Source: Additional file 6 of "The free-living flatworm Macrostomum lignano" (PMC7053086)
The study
A review introducing Macrostomum lignano, a small (adults 1-2 mm long, about 0.3 mm wide), transparent marine flatworm and simultaneous hermaphrodite, as a laboratory animal. It covers its biology and the available methods, including transgenesis by microinjecting DNA into single-cell eggs.

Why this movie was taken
It illustrates a stable transgenic line, NL24, which carries two fluorescent reporters: mNeonGreen (green) under the ELAV4 promoter, chosen as a testis marker, and mScarlet (red) under the CABP7 promoter, chosen as an ovary marker. The frames have four panels of the same field: top left, transmitted light; top right, transmitted light merged with both fluorescence colours; bottom left, green channel; bottom right, red channel. The panels are unlabelled, so this assignment is read from their appearance. Each has a white scale bar whose length is not given. No clock is printed, and frame interval, duration and playback speed are not stated.

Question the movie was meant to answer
Can the two reporters be seen in a whole living worm, and where in the body does each signal lie?

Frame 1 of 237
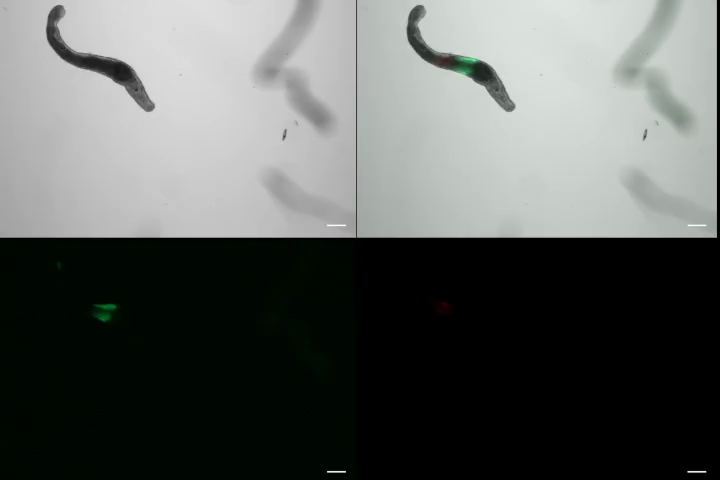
The worm is a simultaneous hermaphrodite, so one transparent body should hold both male and female germlines. In *Macrostomum*, a head with brain and eyes leads into a blind gut; paired testes flank the gut, paired ovaries lie just behind them, then come growing eggs and a tail plate with the male copulatory organ and adhesive glands. Cilia drive gliding, while body-wall muscles bend and shorten the animal. Line NL24 asks whether the ELAV4 and CABP7 promoters mark the two gonads separately in an intact, living worm.

The focused worm is gently S-curved, its pale head carrying a dark eye spot and its tail bent. Behind the head, the dense trunk is probably darkened by gut contents. ELAV4-driven mNeonGreen fills two elongated patches side by side in the trunk, as expected for paired testes. CABP7-driven mScarlet is much dimmer and lies immediately tailward, where ovaries belong; I cannot resolve it into two organs. CABP7 reporters can also label developing eggs (PMC5730564), but no separate mScarlet patch lies behind the ovary region here. Brightness between reporters cannot be compared without exposure settings. A faint spot in the mNeonGreen channel lies near the tail. Sperm in the seminal vesicle is a good candidate, because another ELAV4 reporter line labels it (PMC5730564); but the spot's colour is less pure than the testes', so autofluorescence or scattered light may contribute. The other worms are out of focus, so their expression cannot be judged.

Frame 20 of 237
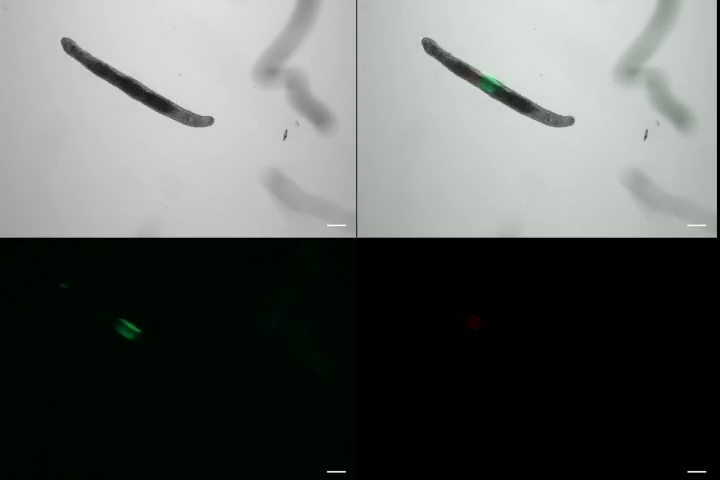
The worm uncoils and advances head first, its rear following later. The head moves forward early while the tail end stays nearly in place and loses its hook; only toward the end does the tail clearly shift forward, leaving the body almost straight with just the head tip turned. This order would fit a tail plate held by its adhesive glands and then released, although the movie shows no attachment directly. Body-wall muscles probably relax the bend, with ventral cilia helping to pull the animal along. The dark gut region, bunched and rounded behind the head at first, draws out into a slimmer column, so its contents are probably redistributed as the trunk lengthens.

The mNeonGreen patches remain paired and parallel to the body axis, and mScarlet remains just tailward, so both reporters sit in organs fixed within the trunk. The faint mNeonGreen-channel spot travels with the tail, which argues against loose debris but leaves sperm and autofluorescence both possible.

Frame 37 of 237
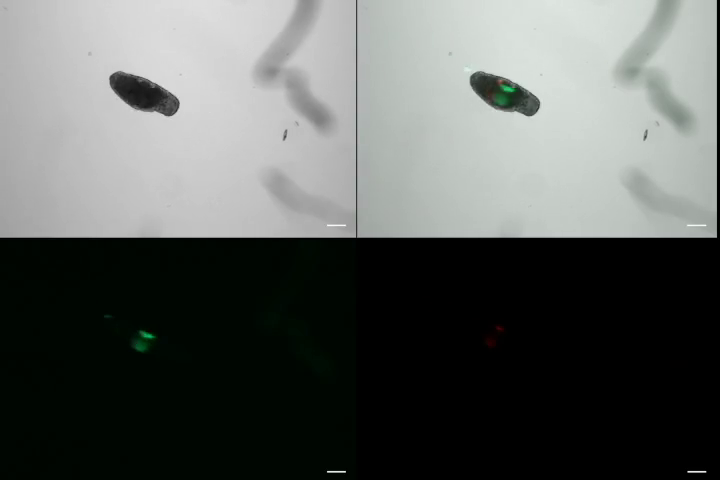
The worm glides briefly head first, then contracts strongly. The tail draws forward and thickens while the head stays extended, then the head pulls back, leaving the body less than half its earlier length and much wider. Longitudinal body-wall muscles probably shorten it, and its nearly incompressible tissues bulge sideways. The trigger, whether touch, excitation light or spontaneous activity, is not shown.

Contraction packs the dark gut region into a block and separates the gonads sideways. The mNeonGreen patches become shorter and spread apart, while mScarlet now resolves into two spots just tailward, supporting paired ovaries separate from the testes. Slightly brighter mScarlet probably reflects compacted or refocused tissue, since new expression is unlikely during a muscle twitch.

The faint mNeonGreen-channel spot follows the tail and now lies just beyond its tip, but within the outline the body held before it shortened. A short delay between transmitted-light and fluorescence images explains this, so the spot can still come from inside the tail, and material stuck to the tail plate need not be invoked.

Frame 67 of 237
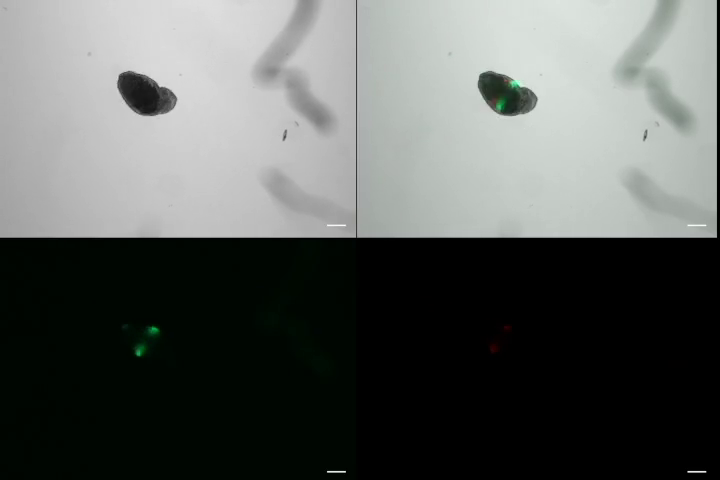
The worm re-extends, probes with its head, then contracts into an even rounder ball, all with little net travel. The head first lengthens and bends sideways, shortens and hooks sharply, then reaches out again, while the tail thins backward; the tail then draws in before the head retracts. Opposing muscles probably drive this, circular fibres narrowing and lengthening the body and longitudinal fibres shortening it, with uneven contraction across the two sides bending the head. Head and tail change length partly independently, implying regional control. The search-like head movements could be exploration or a response to illumination.

The final contraction pushes the mNeonGreen patches toward opposite flanks, with a dimmer mScarlet spot just tailward of each, strengthening the paired testis and ovary reading.

The faint mNeonGreen-channel spot now lies inside the tail outline. It sat outside only when the tail was retracting, where the tail had just been, so a tail source seen with channel delay still fits and stored sperm remains possible.

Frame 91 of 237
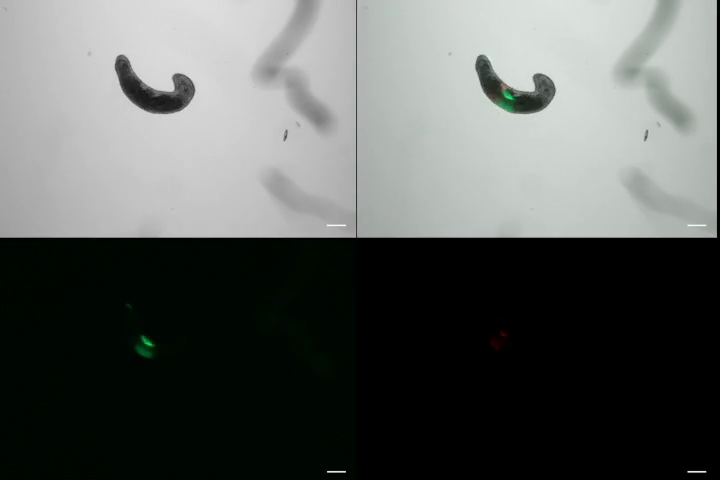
The worm unfolds from its ball into a V, then the head reaches out, becomes thin, and finally shortens and hooks back toward the trunk. Longitudinal muscles probably relax while circular fibres squeeze the body longer; stronger contraction along one flank would explain both the trunk bend and the final hook. The wrinkled inner edge of the bend suggests body wall folded on the shortened side. The rear also re-extends, carrying the tail end backward by about a fifth of the extended body length by the time the head is thin. The tail end is therefore not fixed in place, and nothing here shows adhesive anchoring.

As the trunk lengthens, the mNeonGreen patches swing from opposite flanks back to elongated, side-by-side positions, with two dim mScarlet spots still tailward. This reversal, with little change in total reporter signal, indicates that the muscles rearrange fixed gonads rather than altering expression.

The faint mNeonGreen-channel spot moves away from the testes as the rear extends and lies at the tail tip, strengthening a tail-associated source; sperm and autofluorescence remain unresolved.

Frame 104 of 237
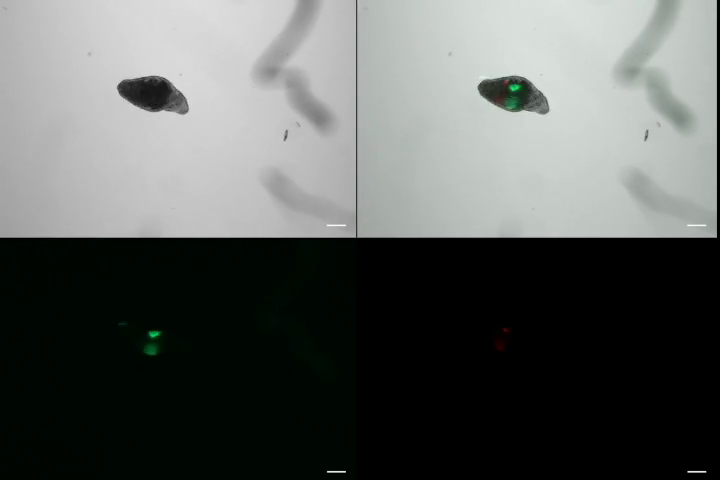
The worm reverses its head bend, then shortens its trunk and tail while the head is drawn out to a slim point. The head first leaves its hook and turns, blunt and folded, toward the opposite flank while the trunk keeps its original curve, so longitudinal muscles at the two levels are probably active on opposite sides. The tail then draws toward the head and the trunk shortens into a broad dark block, beside a slim, pale head free of dark gut contents. This again suggests separate regional control; the trigger remains unseen.

Shortening turns the paired mNeonGreen patches from oblique and elongated to compact and spread across the body, with two weak mScarlet spots tailward. On the same flank, both signals are brighter and sharper, probably because those organs lie nearer focus or beneath less tissue.

The faint mNeonGreen-channel spot smears at the tail's edge, on the side the tail just left, favouring channel delay over stuck material without identifying the source.

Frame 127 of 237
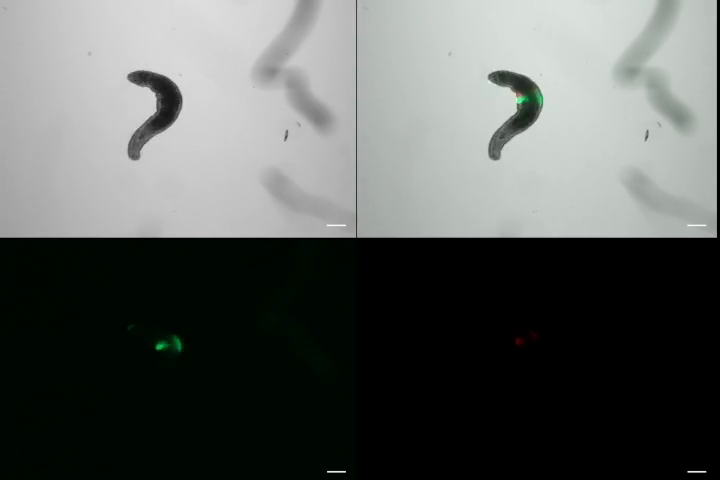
The worm folds its head sharply back against the trunk, then extends it in a sweep that opens the body from a tight hook to a broad C. Longitudinal muscles along the concave flank probably make the fold; their relaxation, with circular muscles squeezing the body longer, would drive the opening. The tail narrows as the head lengthens but shifts only slightly, so this is reorientation rather than travel.

The bend treats the two flanks differently: the mNeonGreen-labelled testis on the convex side is drawn into a thin arc along the body wall, while its partner lies near the concave edge, with an mScarlet spot tailward of each. The brighter testis is now on the opposite flank from before, supporting focus or overlying tissue, not unequal expression, as the cause of left–right differences.

The faint mNeonGreen-channel spot again trails just behind the moving tail, consistent with channel delay; its source remains unknown.

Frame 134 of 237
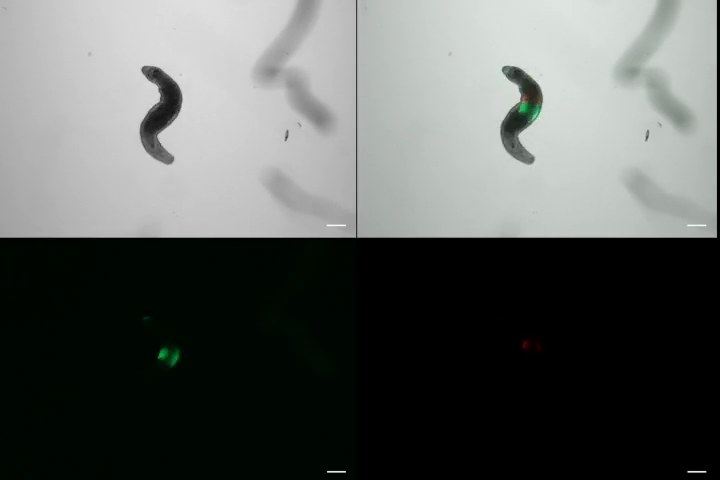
The worm swings its head toward the opposite flank, turning a broad C into an S, and draws its tail forward along the body's curve. Longitudinal muscles probably shorten one side at head level and the other side in the trunk, again pointing to separate regional control. The pale head looks shorter and thicker, so some tissue shortening accompanies the turn. Cilia could help carry the trunk forward, and the tail's shift means any adhesive hold there had been released.

As the bend at gonad level eases, the convex-side mNeonGreen testis changes from a thin arc into a shorter patch beside its partner, with two mScarlet spots still tailward. The pairs shift together, as fixed organs should. The faint mNeonGreen-channel spot now lies within the tail tip, supporting a tail source.

The same posture is repeated for about six frames and then replaced in one step, so these are repeated camera images, and neither pauses nor sudden starts by the worm can be read from them.

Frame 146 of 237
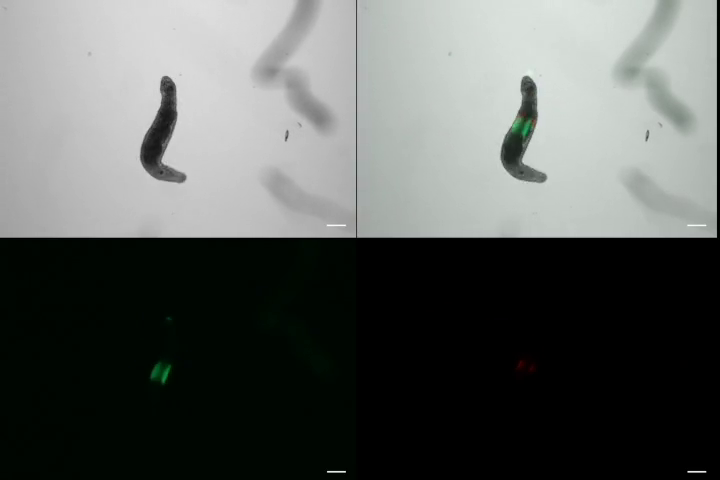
The worm straightens its head end, then folds it sharply toward one flank while drawing its rear forward. The head first extends into a long, slim column with the tail tip nearly stationary, probably because longitudinal muscles relax while circular muscles narrow the front of the body. The head then shortens and bends almost at a right angle, fitting longitudinal contraction along the concave flank, while the rear curve opens and the tail advances. Front and rear therefore change in different ways, again implying regional control. The abrupt change after an unchanged posture may reflect repeated images, so I cannot time the bend.

The rear trunk becomes slimmer and dark material is concentrated farther forward, so gut contents are probably pushed headward. As the trunk at gonad level straightens, the mNeonGreen testes become elongated and parallel, with two weak mScarlet spots, the likely ovaries, still tailward. The faint mNeonGreen-channel spot moves from inside the tail tip to just behind it as the tail advances, again consistent with channel delay.

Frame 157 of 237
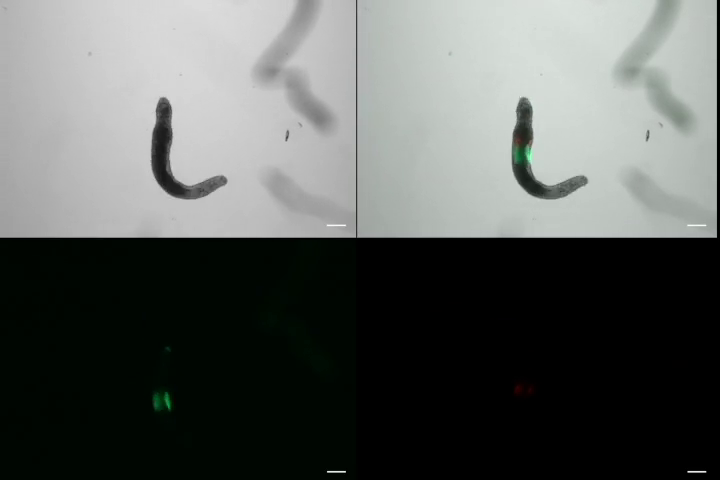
The worm extends its head forward, then curls its front toward the same flank as before while the whole body advances. Longitudinal muscles on the concave flank probably relax as circular muscles narrow and lengthen the head, opening the near right angle into a gentle arc. Renewed shortening of that flank would then make the broad J. Now the front trunk, gut included, enters the bend that earlier lay just behind the head, so this looks like a steered turn.

The gonads move forward first with the tail lagging, then both advance together. Ciliary gliding could pull the trunk along, and any adhesive hold at the tail must have been released. The dark gut column stretches out around the curve again, reversing its earlier packing.

The mNeonGreen testes become shorter and spread toward opposite flanks, with two weak mScarlet spots still tailward. The faint mNeonGreen-channel spot lies inside the tail tip again, even though the tail has advanced; this supports a tail source but does not identify it.

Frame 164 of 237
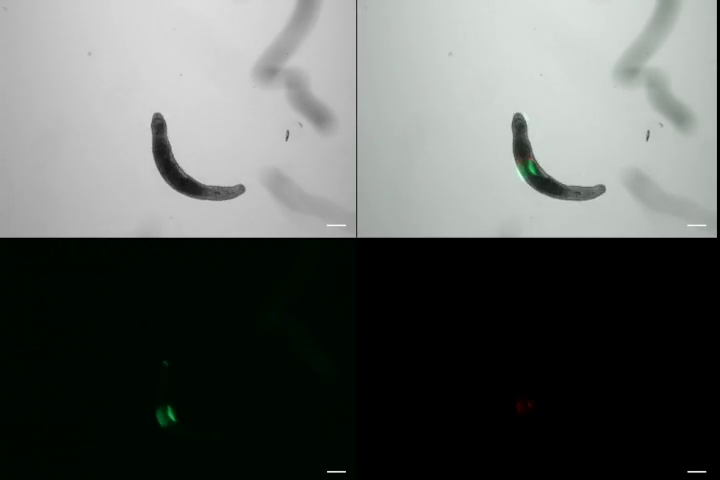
The worm glides forward, head leading, as its J opens into a shallow arc. Head and tail advance by similar amounts and body length changes little, so ventral cilia probably supply most of the propulsion while longitudinal muscles on the concave flank relax and ease the turn. Any adhesive hold at the tail must again be absent. The shift appears in one step, so its speed cannot be read.

The trunk at gonad level now curves, bringing the mNeonGreen testes to the convex and concave flanks, with two weak mScarlet spots still tailward of them. Part of the convex-side testis signal falls outside the body wall, although a testis cannot leave the body. It lags the trunk, which moved toward its concave side, while the faint mNeonGreen-channel spot lies on the side the tail has just left. These opposite offsets, each trailing the local movement, strongly support channel delay and a source inside the tail; sperm and autofluorescence remain possible.

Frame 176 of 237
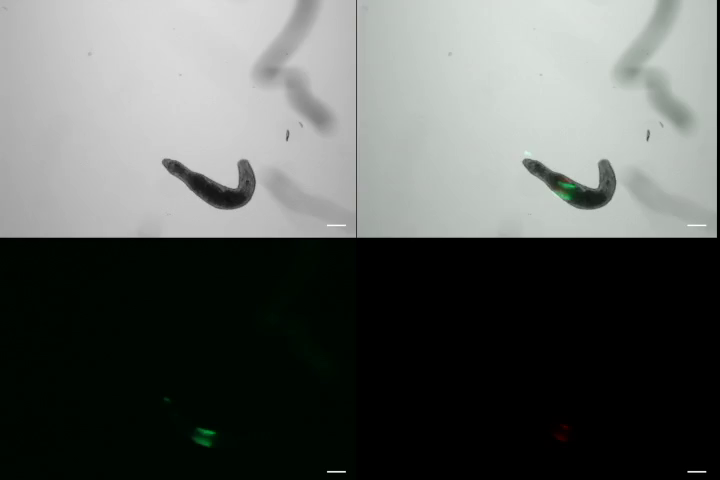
The worm glides forward a little further, then folds its front sharply toward the flank that was already concave, while the rear keeps following. Head and tail first advance together and the arc flattens, fitting ciliary propulsion. The head then swings nearly to a right angle as the tail continues forward, probably because longitudinal muscles shorten that flank around the front trunk. The turn begins where the head meets an out-of-focus neighbour, but the two lie at different depths, so avoidance by touch is only a guess.

The trunk straightens at gonad level while a narrowed region appears ahead of the tail tip, probably from local circular-muscle tone. The mNeonGreen testes, now parallel and elongated along the trunk, fall back inside the body outline, with two weak mScarlet ovary spots tailward. This recovery supports channel delay as the cause of the earlier displacement. The faint spot again trails just outside the advancing tail.

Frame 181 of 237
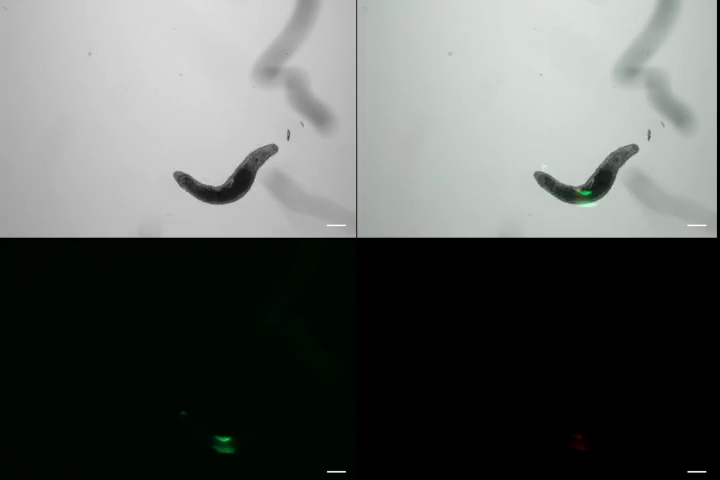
The worm reopens its head fold and reaches forward along a new heading, turning its tight front hook into a broad V. The longitudinal muscles that shortened the concave flank near the head probably relax while circular muscles push the head outward. The head tip even bends slightly toward the opposite flank. The main bend now sits farther tailward, at gonad level, probably because the trunk moves forward through the turn. The tail also advances, by roughly an eighth of the body length, and loses its narrowed region, so the local circular-muscle tone has relaxed. Dark gut contents bunch just behind the pale head, suggesting they are pushed headward as the rear trunk bends.

The mNeonGreen testes again lie on the concave and convex flanks, with two weak mScarlet ovary spots tailward. The convex-side testis signal spills outside the body wall while the tail spot lies beyond the opposite edge, which fits channel delay during opposing movements of trunk and tail. The head's return past the out-of-focus neighbour weakens my guess of touch avoidance.

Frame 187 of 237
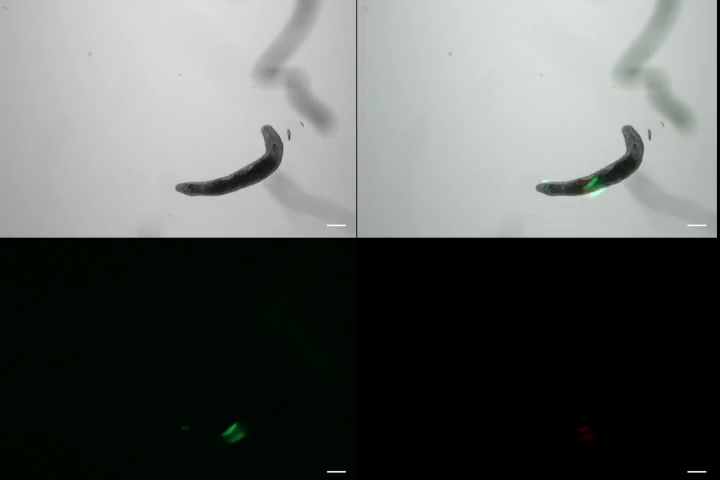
The worm moves its bend from the trunk back to the head: the V at gonad level opens almost straight while the head, just extended, folds toward the flank that was already concave. Longitudinal muscles on that flank probably relax in the trunk and shorten where the head joins it, another sign of regional control. The head's reach therefore looks like a brief probe, not the new heading I called it. The tail swings sideways with almost no forward gain, so muscle bending, more than ciliary gliding, accounts for this change. Dark gut contents spread from a bunch behind the head into a slimmer column, as expected when a bent trunk opens. The step is too abrupt to time.

The mNeonGreen testes become elongated and parallel to the trunk again, with two weak mScarlet ovary spots tailward. Testis signal still spills past the formerly convex flank, while the tail spot lies on the opposite edge, each on the side its region just left, again fitting channel delay.

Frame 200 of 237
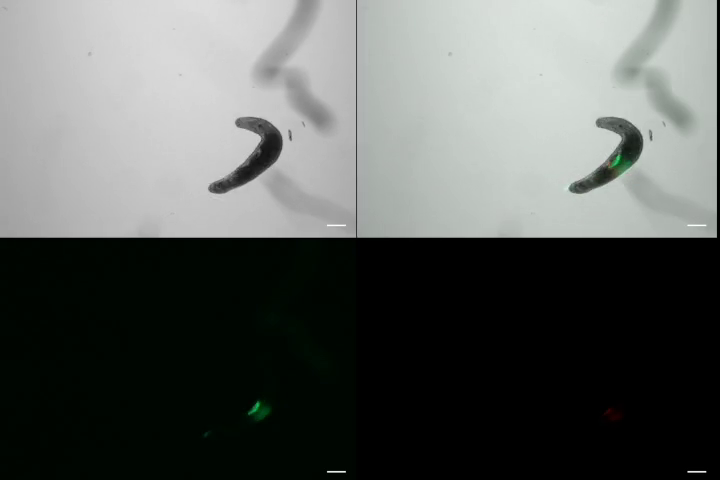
The worm again reaches forward with its head, then folds it toward the already concave flank while drawing the rear closer. Relaxed longitudinal muscles and circular squeezing probably open the earlier head bend into a smooth, slender arc. Renewed longitudinal shortening along the concave flank then makes a tight hook. The tail advances in both phases, and the body ends shorter and thicker, so contraction pulls in the rear while cilia may assist. Any adhesive hold there has been released. Repeated reaching and folding toward one flank suggests a stepwise turn, so "brief probe" was probably too narrow a reading. Two postures interlaced in one image support repeated camera images, so speed remains unreadable.

As the trunk shortens, dark gut contents pack into a broader block, and the mNeonGreen testes change from slim and parallel to compact, one sharper near the concave flank. Weak mScarlet stays just tailward, its two ovary spots now barely separable. The faint spot trails just behind the advancing tail, again fitting channel delay.

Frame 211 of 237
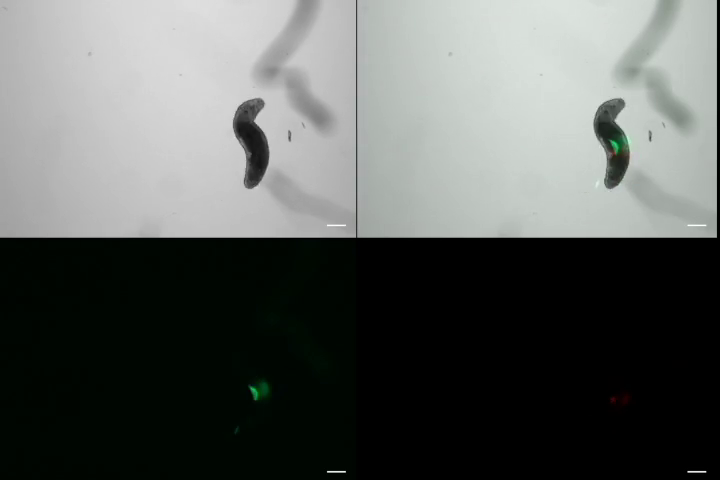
The worm first reaches forward out of its hook, then shortens strongly and swings its head to the opposite flank. In the reach, the body becomes a slender, broad C with the tail tip nearly in place, fitting relaxed longitudinal muscles and circular squeezing. The shortening then draws the tail in sideways and leaves a thick S: the trunk keeps its old curve while the pale head bends the other way, so longitudinal muscles at the two levels probably act on opposite sides. This reversal weakens my stepwise-turn reading; exploratory head sweeping fits better.

Shortening packs the dark gut contents into a dense trunk block. The mNeonGreen testes spread across the body, the one near the concave flank sharper, and the two weak mScarlet ovary spots separate again just tailward. Testis signal spills past the convex edge while the tail spot lies on the opposite side, each where its region has just been, so channel delay again explains both.

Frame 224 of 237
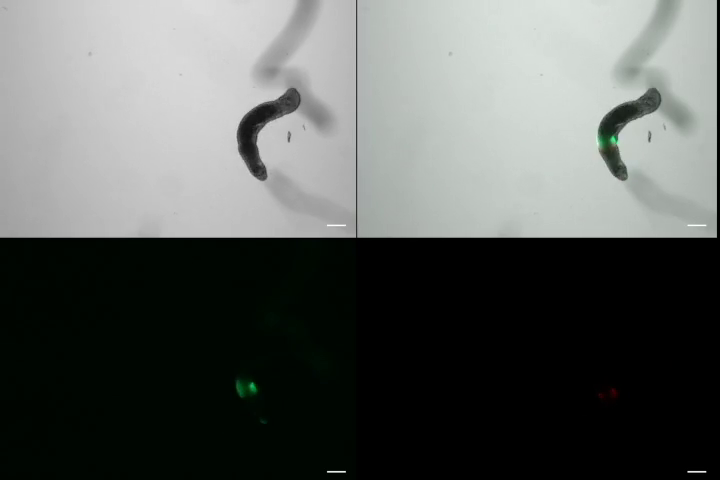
The worm turns its latest head swing into a change of heading: the head reaches out toward the flank it had just bent to, then the trunk follows. In the first step the head becomes long and slim, probably squeezed by circular muscles. The trunk loses its opposite curve as the tail swings across, turning the S into a sharp bend behind the head, so longitudinal shortening has probably switched flank in the trunk. Next the bend moves tailward and opens into a smooth C. Dark gut contents stretch forward around it while the tail tip stays nearly in place, and the head shortens and broadens. Cilia may help draw the front forward. The sweep I called exploratory therefore also steered the animal.

The compact mNeonGreen testes end on opposite flanks within the body outline, with two weak mScarlet ovary spots just tailward. The faint spot lies at the tail's trailing edge after its swing, then inside the nearly stationary tip, supporting channel delay and a tail source.

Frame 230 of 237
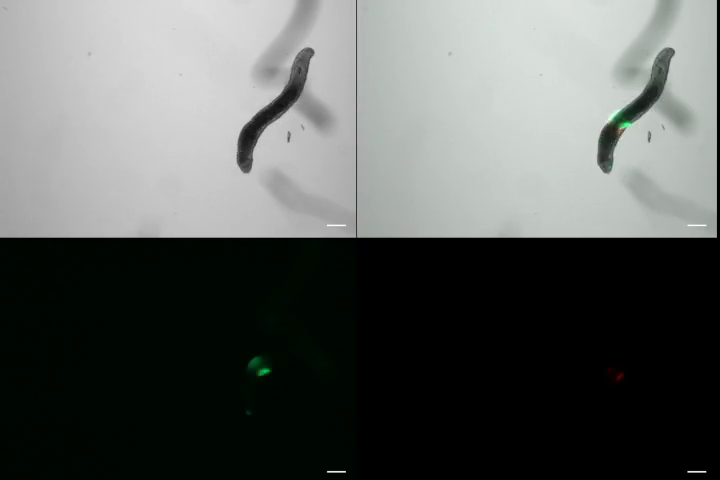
The worm lengthens and opens its C into a shallow S, reaching its head back toward the formerly convex flank. Longitudinal muscles on the concave flank probably relax at mid-trunk, circular muscles narrow the front, and slight shortening of the other flank behind the head makes the new bend. The rear keeps some of its old curve, again implying regional control. This partly undoes the change of heading I reported, so the worm is still correcting its direction. The tail swings sideways and advances slightly, so any adhesive hold had been released. The jump follows an unchanged posture, so its speed cannot be read.

The gonads shift headward as the trunk advances, and dark gut contents draw out into a straighter column. The paired mNeonGreen testes lie obliquely across the trunk. Of the two mScarlet ovary spots tailward, the one near the formerly concave flank is now about three times brighter at its peak than its partner, while total mScarlet hardly changes, so focus or overlying tissue, not expression, probably makes the difference. Testis signal spills past the formerly convex flank, while the tail spot lies near the opposite edge, each on the side its region just left, as channel delay predicts.

